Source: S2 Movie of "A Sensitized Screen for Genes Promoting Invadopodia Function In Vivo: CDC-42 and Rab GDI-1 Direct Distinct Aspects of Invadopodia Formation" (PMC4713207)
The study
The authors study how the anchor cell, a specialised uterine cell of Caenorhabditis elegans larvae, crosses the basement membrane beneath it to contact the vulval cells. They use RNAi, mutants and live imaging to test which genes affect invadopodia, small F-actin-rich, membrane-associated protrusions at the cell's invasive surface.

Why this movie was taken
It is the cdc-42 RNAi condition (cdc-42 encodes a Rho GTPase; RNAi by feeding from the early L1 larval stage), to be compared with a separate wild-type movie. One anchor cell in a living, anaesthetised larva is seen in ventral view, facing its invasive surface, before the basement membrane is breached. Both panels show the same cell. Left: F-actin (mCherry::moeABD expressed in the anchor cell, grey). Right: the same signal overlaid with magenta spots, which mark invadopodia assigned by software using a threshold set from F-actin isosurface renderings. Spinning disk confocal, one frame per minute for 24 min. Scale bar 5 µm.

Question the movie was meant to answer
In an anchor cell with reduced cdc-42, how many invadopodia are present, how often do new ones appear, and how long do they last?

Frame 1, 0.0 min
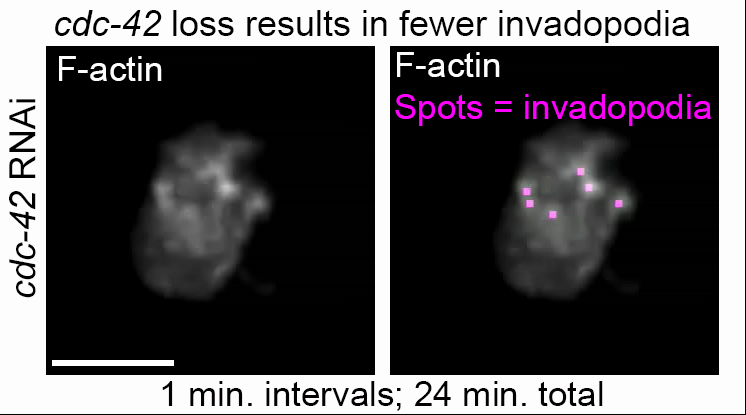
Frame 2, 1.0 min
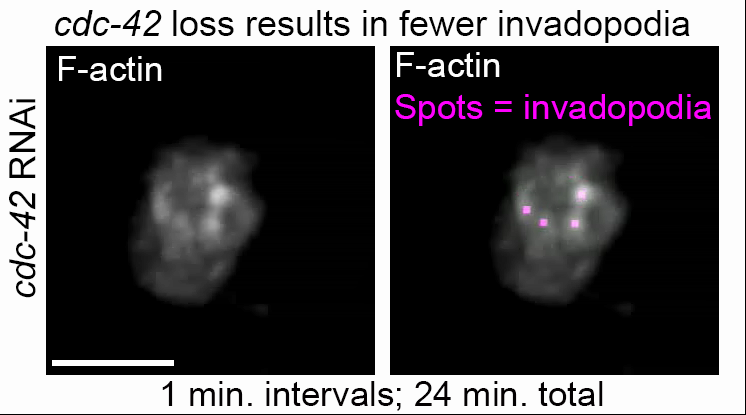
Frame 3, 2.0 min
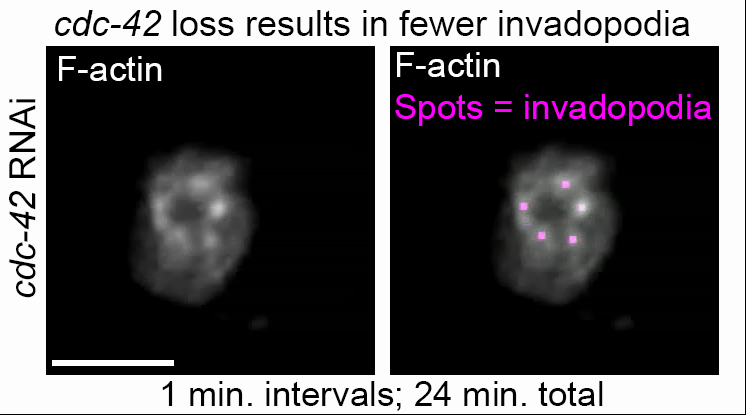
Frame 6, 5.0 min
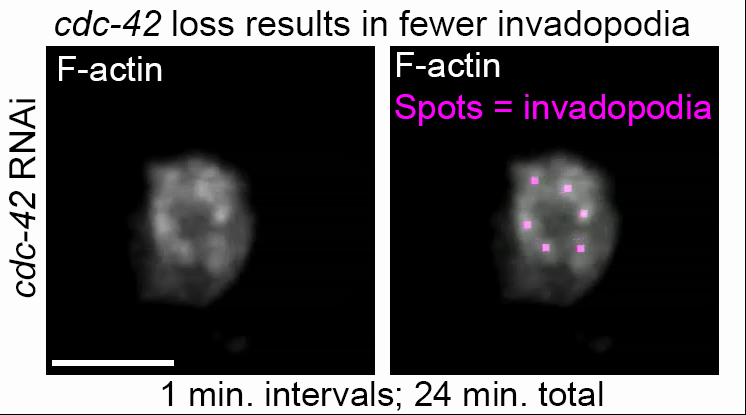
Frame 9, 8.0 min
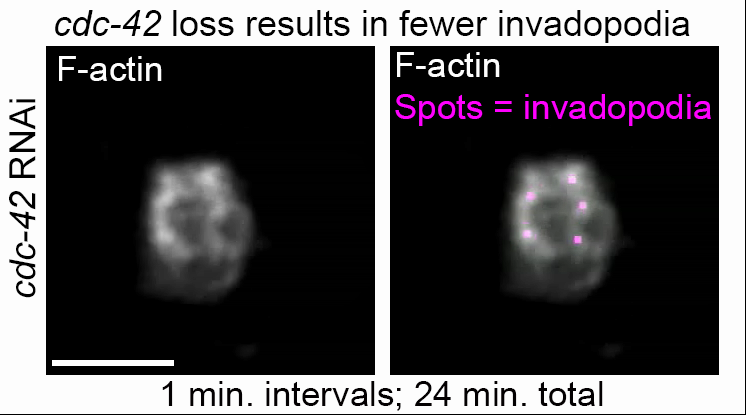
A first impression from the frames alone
One upper site is an almost continuous invadopodium hub for over 20 min and ends as the brightest F-actin focus. Seen: a spot is scored within about half a micrometre of the same upper position in nearly every frame. It is clearly missing its own mark at 1 min and at 23 min, when bright F-actin still sits there. At 11 and 17 min two marks flank the position. F-actin there pulses (bright at 8, 10, 16 and 20-24 min, dim around 14 and 18 min) and is strongest at the end. The notes split this into shorter-lived foci and understate its continuity. Known: invadopodia in this cell usually last about a minute or so. Inference: the location has a memory much longer than one protrusion, perhaps a nucleator or receptor cluster or a mechanically favoured matrix spot that fires repeatedly. It may be a candidate breach site, or a stalled protrusion that cannot finish without CDC-42.

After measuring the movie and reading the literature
Invasive-cell actin spot keeps returning to one place
In one worm anchor cell with reduced CDC-42, software marked an invasive protrusion within half a micrometre of the same place in up to 24 of 25 one-minute frames, but a second place had 22 of 25 and the one normal cell had 20 of 25 and a stronger final bright focus, so nothing here points to a special CDC-42-dependent hub.

The tests that would show a hub, namely F-actin imaged in seconds with receptor, nucleator and basement membrane markers, cannot be run on this movie, and the available test against average F-actin came out negative. What remains is a count in one cell.

Anchor cell invadopodia usually last about a minute. In this cdc-42 RNAi cell, marks recovered from the overlay fall within 0.5 um of one upper point in 24 of 25 frames, or 23 if a doubtful mark at 23 min is dropped, with or without registration to the outline. A separate detector on the unmarked panel gives 23 of 25. Late brightening is real: local F-actin rises from about twice the cell mean to 3.1 times at 22-23 min while the cell mean is steady. Part of the reader's 'missing' marks is a display effect, because magenta fades on bright grey; the bright focus at 1 min is marked, but lies about 0.7 um from the site.

The meaning is modest. About five marks per frame share a small actin ring, and a second site has 22 of 25. Marks placed by average F-actin reach 22.5 of 25 at their best site, so 24 is not exceptional (p about 0.18). Marks placed by each frame's own F-actin do fall short (p 0.005-0.02), so patches persist beyond crowding. Linked strictly, the tracks last at most seven frames, in line with the published lifetimes.

The other movies, one cell each, do not support a CDC-42 effect. Their busiest raw sites reach 20 (wild type), 20 (lin-3 RNAi) and 19 of 25 (gdi-1 RNAi); gdi-1 has no long run. The wild-type cell also ends with one dominant focus, stronger at 3.5 times the cell mean; the lin-3 and gdi-1 cells do not. Against a general rule, lin-3 occupancy does not exceed the frame-by-frame null, and gdi-1 does so only before registration.

I conclude that a few slowly changing F-actin patches keep producing marks (about 65%). The cause of their persistence is untested. A cortical fold seen in projection is the main rival, as cdc-42 RNAi cells carry actin off the invasive face; a molecular hub is less likely. Breach prediction is untested.

The source paper, the nearest one I could open, reports lifetimes and single breaches after cdc-42 RNAi but, in the passages and figures seen, no map of re-use; its 10-min window would miss it. Key anchor-cell papers were unavailable, so novelty is uncertain.

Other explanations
1. Out-of-plane cortical fold or lateral actin seen in projection, as the main cause. About 13%. For: the site is about 1 um inside the margin on a ring around a dark centre; cdc-42 RNAi cells show actin off the invasive face (Fig 5B, 4/9 polarised); the outline changes at 20-24 min. Against: compact focus. Needs the z-stack, which is not available.

2. A molecular hub (nucleator, receptor or matrix site) firing repeatedly. About 12%. For: excess over the frame-by-frame null; late peak. Against: second site at 22/25; repeat sites in all four cells. Needs UNC-40, integrin or WSP-1 imaged together with F-actin; not possible here.

3. One long-lived invadopodium split by the tracker. About 7%. For: linking at 0.5 um joins 2-17 min. Against: the mark shifts by about 0.4 um in some minutes (for example 15 to 16 min) and there are two marks at 11 and 17 min. Needs imaging in seconds.

4. The final focus is a stalled or candidate breach specific to CDC-42 loss. About 2%. Against: the wild-type cell has a stronger one. A breach in either genotype cannot be tested without a basement membrane channel.

5. Bleaching, gain or drift. About 1%: steady cell mean; same count raw and registered.

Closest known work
Nearest paper opened: PMC4713207 (the source). Same: the cell type, marks and lifetimes, including a 5+ min class, and usually single breaches after cdc-42 RNAi. Left as new: only the positional count, that short-lived marks recur within 0.5 um of one place in 24/25 frames of one cell and 18-21/25 in three others.

PMC7815685 (opened at passages): review; UNC-40/DCC polarises to the invasive membrane and leads to a single protrusion; cites oscillatory UNC-40 clustering. No repeat-site measurement in the passages read.

PMC4151141 (oscillatory clustering of UNC-40): tried, not in the open collection; the likeliest precedent, untested.
PMC6372315 and PMC6233148 (anchor cell invasion): tried, not available.
PMC4103095 (automated invadopodia dynamics) and PMC4771172 (SPARC, anchor cell): search results only, not opened.
Absence of a direct match is weak evidence, since the key anchor-cell papers could not be read.

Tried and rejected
Came out against a special hub: mean-actin null not exceeded (p 0.18-0.19); left site 22/25; my detector finds 25/25 and 23/25 at two places in the lin-3 cell and 21/25 at three places in wild type, so high occupancy is not remarkable.

Came out against general site memory: lin-3 occupancy does not exceed the frame-by-frame null (p 0.10-0.22), gdi-1 does so only in raw coordinates (p 0.03 raw, 0.09 registered) and its runs do not (p 0.34-0.49); other-movie occupancy never exceeds the mean-actin null (p 0.28-1.0).

Came out against my modest reading: main exceeds the frame-by-frame and rotation nulls and ranks first of four cells.

Rejected: 1-min mark as a software miss at the bright focus (marked, washed out); CDC-42-specific final focus (wild type stronger); drift; bleaching. Unresolved: 23-min mark.

Not done or not possible: registration for rotation or deformation (matters most for wild type, whose outline collapses late); z-planes; second-scale imaging; other markers; more cells per condition.

